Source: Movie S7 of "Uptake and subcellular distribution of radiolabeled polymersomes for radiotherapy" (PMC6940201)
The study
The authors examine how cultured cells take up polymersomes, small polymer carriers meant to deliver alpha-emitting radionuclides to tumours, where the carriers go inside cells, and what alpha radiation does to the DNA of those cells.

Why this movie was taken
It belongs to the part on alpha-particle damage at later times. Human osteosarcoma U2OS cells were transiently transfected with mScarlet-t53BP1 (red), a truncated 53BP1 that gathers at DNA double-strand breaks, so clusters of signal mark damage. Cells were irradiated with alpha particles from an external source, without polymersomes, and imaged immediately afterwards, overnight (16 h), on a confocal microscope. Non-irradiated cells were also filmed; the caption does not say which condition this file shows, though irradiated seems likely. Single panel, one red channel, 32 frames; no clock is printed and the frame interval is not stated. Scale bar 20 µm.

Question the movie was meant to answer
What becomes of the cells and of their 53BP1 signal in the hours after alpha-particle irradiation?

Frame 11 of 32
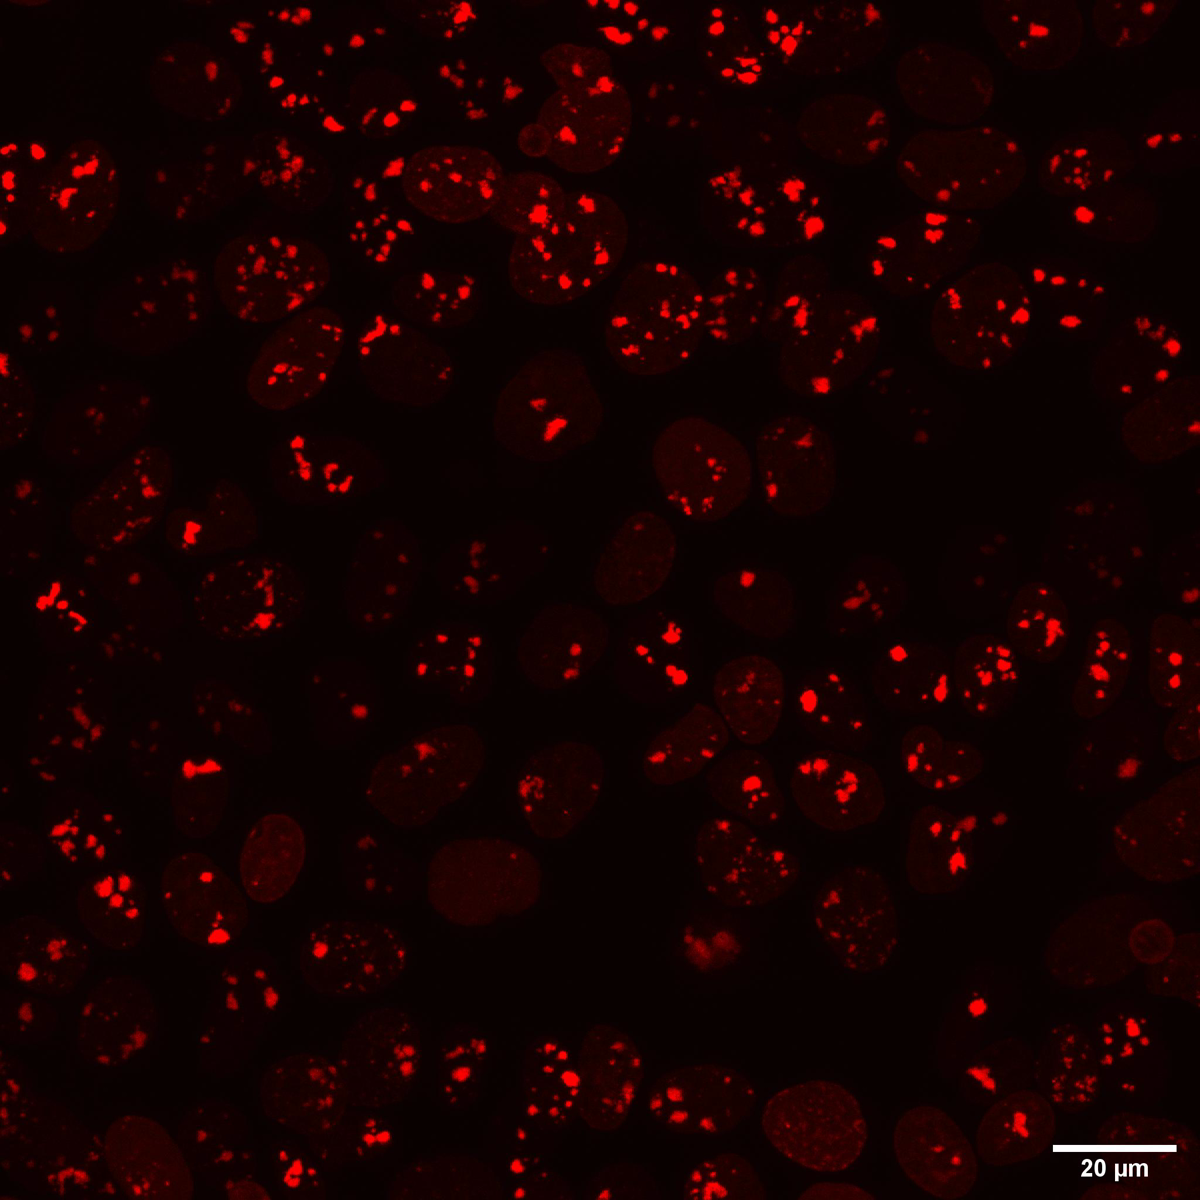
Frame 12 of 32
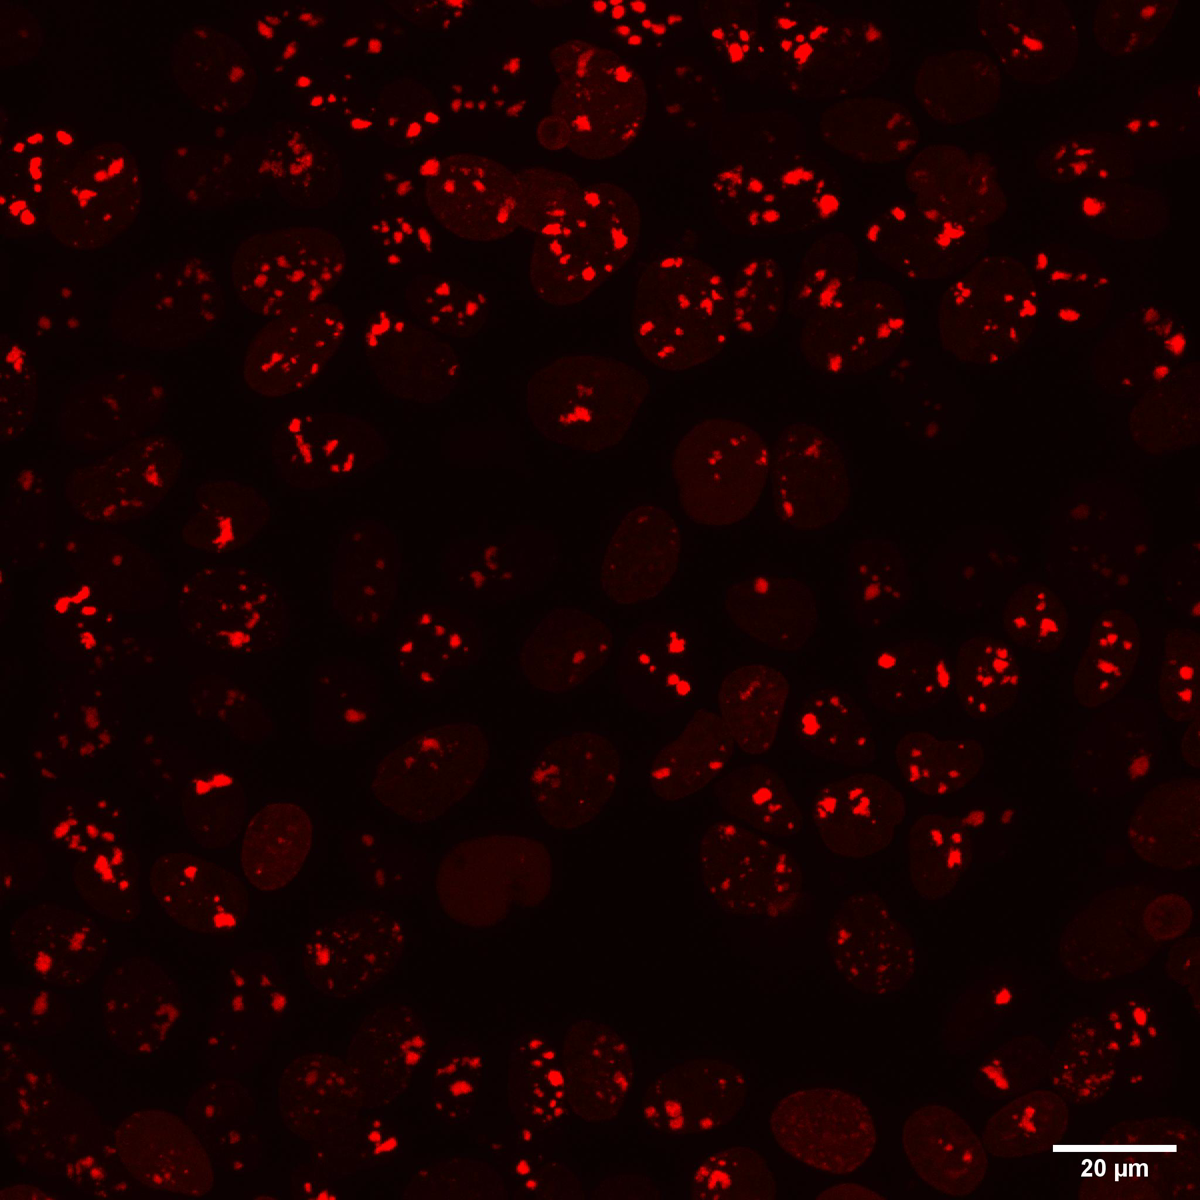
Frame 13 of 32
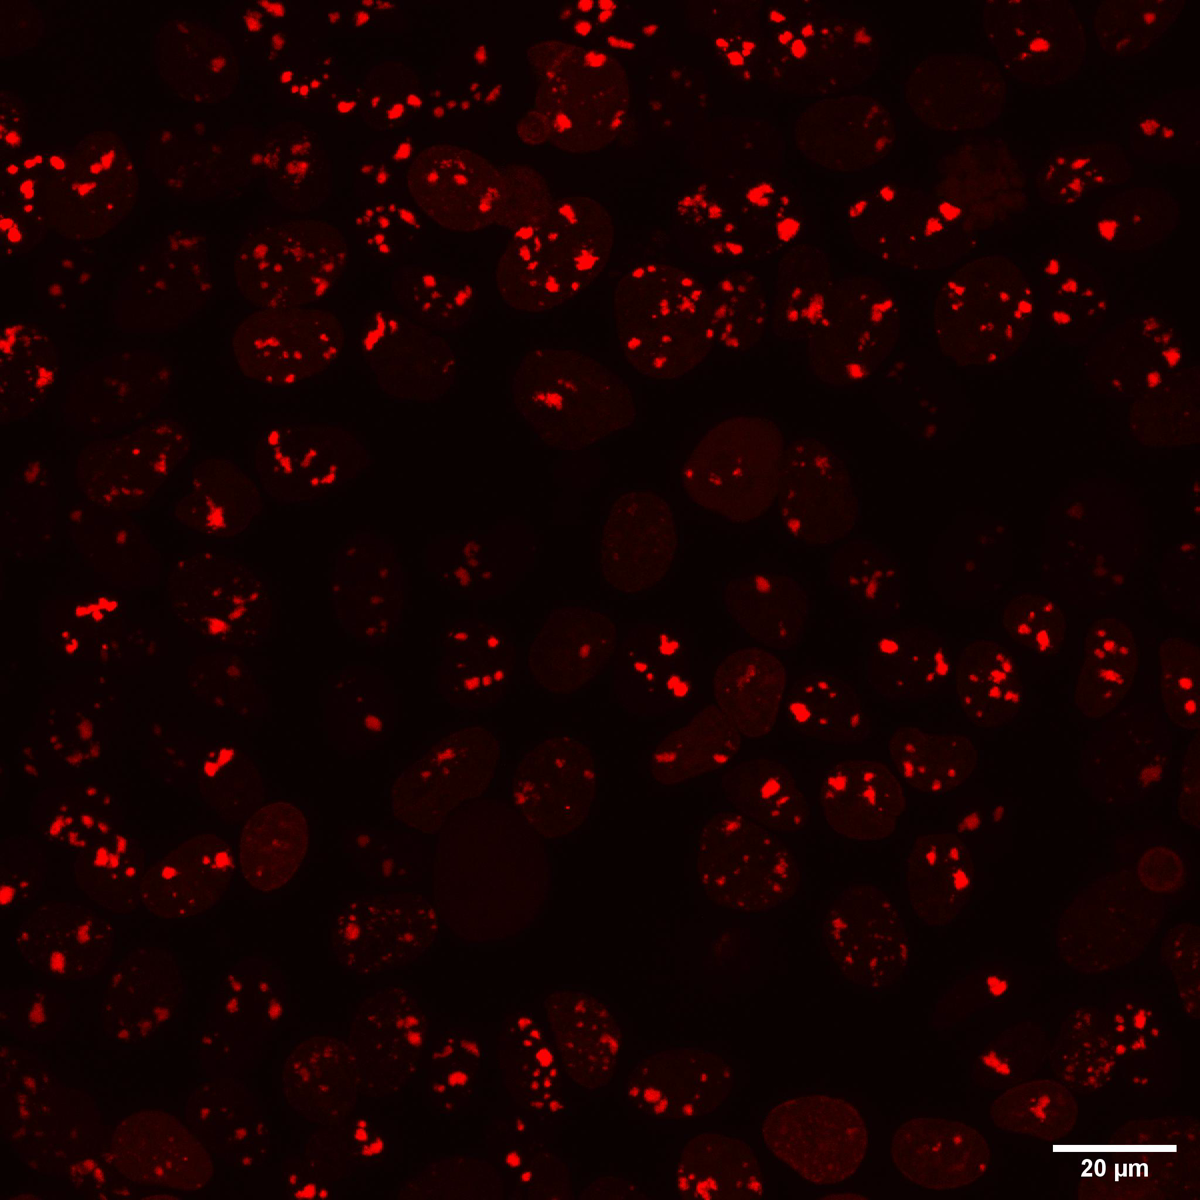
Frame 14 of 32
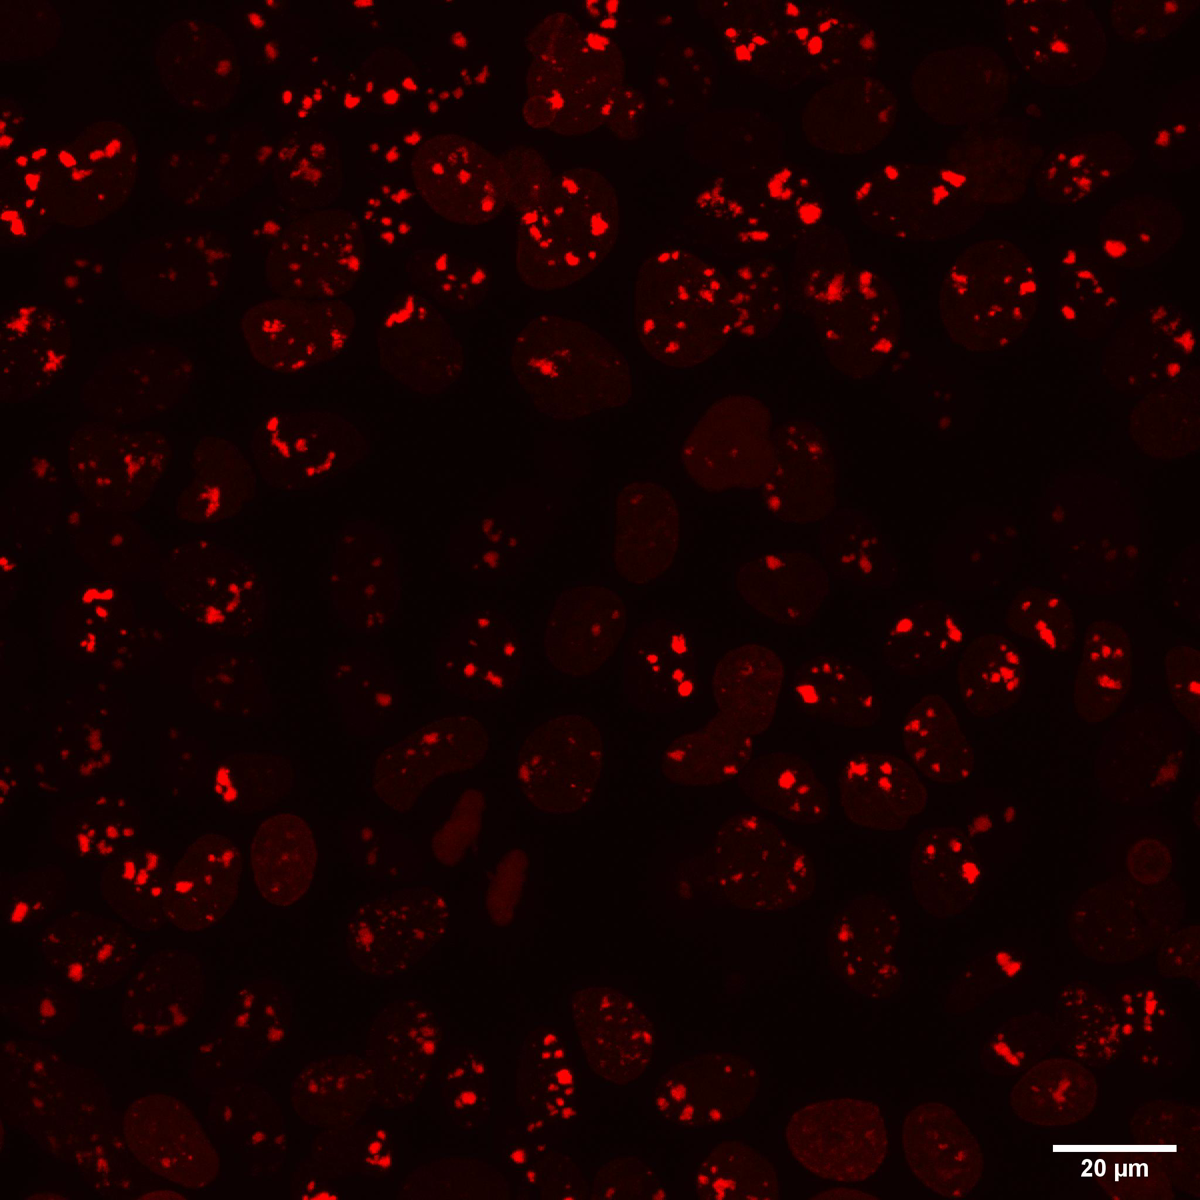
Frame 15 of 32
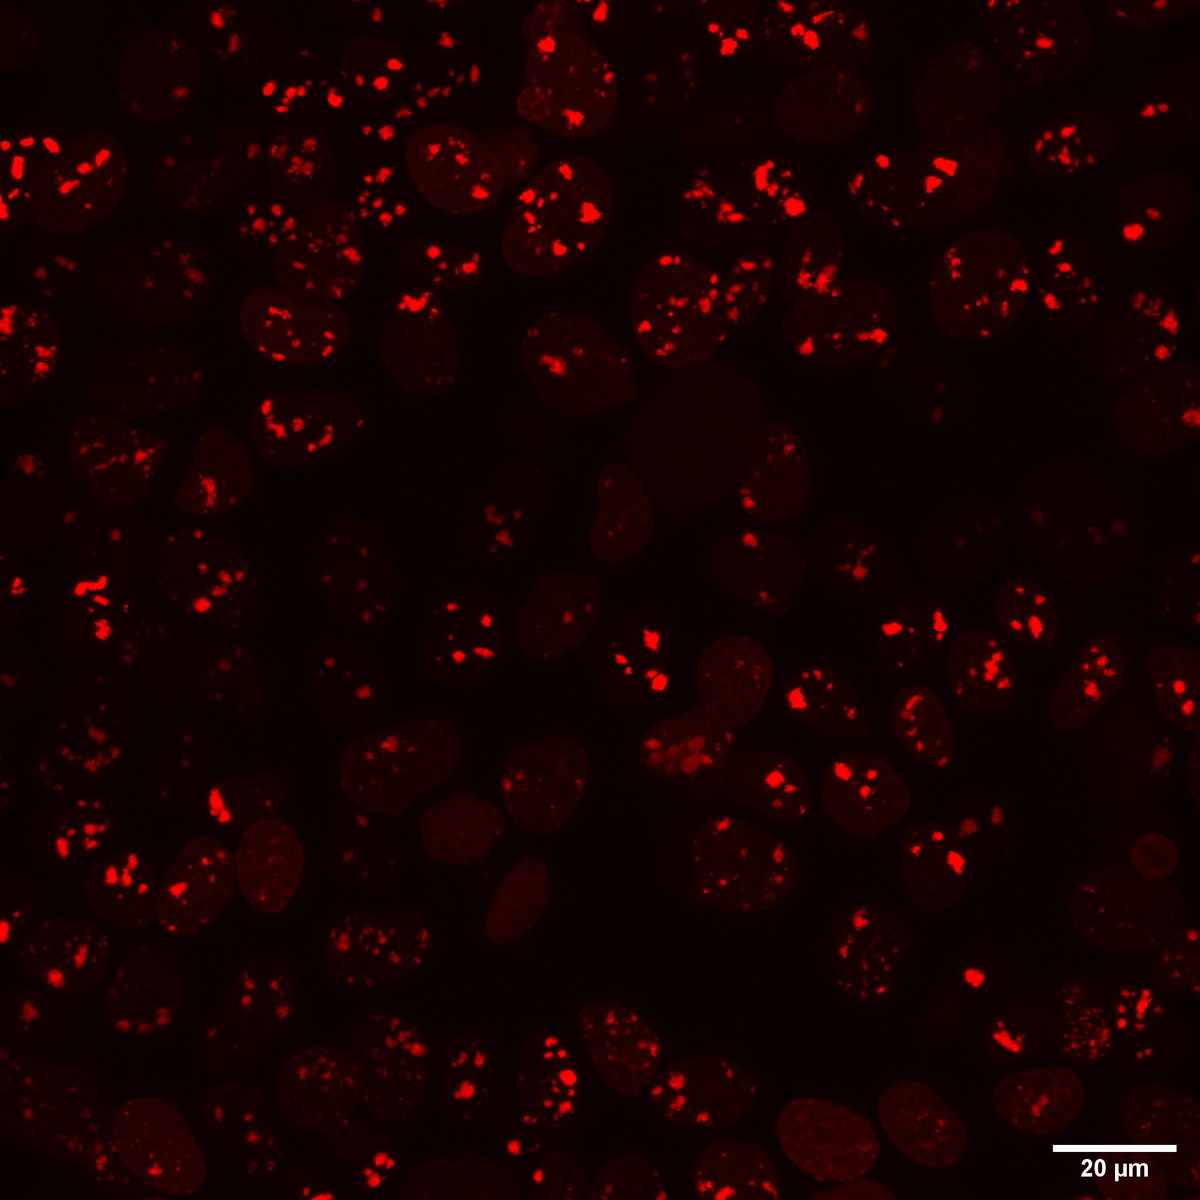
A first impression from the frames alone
53BP1 foci fade while the nucleus is still intact, one to three intervals before envelope breakdown. In the frames, the central nucleus goes from several clear foci (frame 11) to a few weak spots (frame 14) while its outline stays sharp, then becomes a wide dim pool (frame 15). The upper-right nucleus weakens similarly (frames 25-27) before its pool appears in frame 28. If frames are about half an hour apart, the central cell's fading starts an hour or more before breakdown. That seems early for the mitotic kinase block on RNF8/53BP1 known from other work. Inference: the cell may dismantle 53BP1 domains in late G2 as part of checkpoint recovery, before the breaks are all mended. Fading could then forecast division. Rotation out of focus or real repair could contribute.

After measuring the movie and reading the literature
Damage-marker spots fade just before cells divide
In four of four measurable cells entering division after alpha irradiation, the bright 53BP1 spots shrank sharply in the last frames before the nucleus opened; they returned strongly in the daughters of one heavily damaged cell but only weakly so far in two others, so the cause is not settled.

First, what cannot be tested: there is no z-stack, second break marker, kinase sensor or unirradiated dish here. The cause of the fading is therefore inferred.

The fading itself is real in 4 of 4 measurable cells entering mitosis. Scanning all 32 frames gave cells whose sharp nucleus becomes a wide dim pool and then re-forms; three show two daughters and one shows a single clear nucleus in the section. The share of nuclear signal held in foci falls 0.221, 0.146, 0.094, 0.034 in the central cell (frames 11-14, pool at 15), and 0.286 to 0.070 in the upper-right cell (frames 24-27). It reaches zero in the upper-left cell one frame before its pool. A sparsely marked fourth cell fades too. In the three heavily marked cells the last step keeps 0-38% of the share; none of 171 matched steps in nuclei not seen to divide falls that low, the minimum being 47%. For sparsely marked nuclei the test is weaker: four control steps fell below 40%, including one whose foci came back next frame.

Timing is narrower than first claimed. Fig. 4G fits frames 3, 7, 16 and 26, giving 30 min per frame. The steep loss lies within about an hour of envelope breakdown, when three of the four nuclei are dented, which suggests prophase or very late G2. A slower decline 1-2 h before overlaps ordinary nuclei, so slow fading does not forecast division.

Does it occur without repair? The central cell says yes: its upper daughter goes from no foci at frame 16 to a share of 0.51 at frame 26. The other two heavily marked cells, filmed for only 1-2 h after division, show weak return: 0.02-0.03 in one, up to 0.139 in the other. Repair may contribute there. Rotation could exaggerate single values but hardly explains four of four. Regulated release of 53BP1 as mitotic kinases rise remains the best account. That it is too early for those kinases is not supported, though T1609/S1618 phosphorylation is reported low in prophase.

The paper shows the central cell before and after division in Fig. 4G but skips the fading frames and does not discuss them. Absence of 53BP1 foci in irradiated mitotic cells, RAD51 clearance by prophase and return of 53BP1 in daughters are known. What is left is a small live time course after alpha damage: tidy, and of modest interest.

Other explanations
1. Foci rotate or round up out of the section. For: apparently one section (not stated); in-section total falls; one control nucleus loses and regains foci in two frames. Against: 4/4 cells, 0 of 171 matched control steps, sharp nucleoplasm, no foci in pool or telophase. About 10% as sole cause.
2. Real repair, with repaired cells then dividing. For: foci decline field-wide, B declines steadily from frame 18, and foci return is weak in B and C by the end. Against: abrupt last step; strong return in A's daughters. About 17% as main cause; likely contributes to the slow decline.
3. Bleaching, marker loss or display scaling. The field dims (99th percentile 216 to 116) but control foci share changes about 2% per step. About 2%.
4. Saturation. Zero clipped pixels in these nuclei near the end; it would hide loss, not create it. About 1%.
5. Fading unrelated to division. Some non-dividing nuclei fade over several frames (951,97; 565,640; 400,348), so slow fading does not forecast division; this applies most to sparsely marked nuclei.

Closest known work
Nearest opened: PMC2811157 (van Vugt 2010; passages opened): fixed cells; after irradiation mitotic cells have essentially no 53BP1 foci, with no overlap with gammaH2AX foci; 53BP1 is a CDK1/PLK1 target. Same: foci lost by mitosis. New here: only a live time course showing that most loss in 4 cells comes before the nucleus opens.
PMC6751209 (2019; passages opened): T1609/S1618 phosphorylation is low in prophase, rises sharply in prometaphase, and is reversed for G1 foci. Same: off/on cycle. Differs: the loss here precedes that main wave.
PMC2719694 (Ayoub 2009; passages opened): RAD51 foci absent by prophase; gammaH2AX persists in mitotic U2OS. Same pattern, different protein.
PMC5007458 (antephase 2016; passages opened): live 53BP1-mCherry and cyclin B1 after 1 Gy; foci reappear in G1 daughters. Fading before division not measured in the passages read.
PMC4479605 (2015; passages opened): live 53BP1-mCherry; signal loss helps define mitotic events; no pre-breakdown timing in passages read.
PMC7555951 (2020; passages opened): live 53BP1 after alpha particles; foci number does not decline until 13 h; no division timing in passages read.
PMC5855741 (not opened; abstract only): live alpha-induced foci in U2OS for 75 min.

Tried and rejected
Rejected: bleaching or display scaling, repeated frames, saturation. Narrowed: slow fading as a forecast of division (controls also fade); persistence of breaks in all cells (strong return only in A); D's single-step drop (matched by sparsely marked controls). Two extreme control drops in the first pass were a scale-bar overlap and a mislink. Marker release into the nucleoplasm was looked for; only a small rise was found. A's share falls 0.343 to 0.223 at frames 7-8, then 0.252 at 9, showing how noisy one reading is. A pixel count of A's lower daughter was contaminated by its neighbour, so segmented shares are used. Merged tracks (B frame 16, C frame 23) were left out. All ten searches were used; no live paper timing 53BP1 loss against envelope breakdown was found, but only open titles and abstracts were searched.

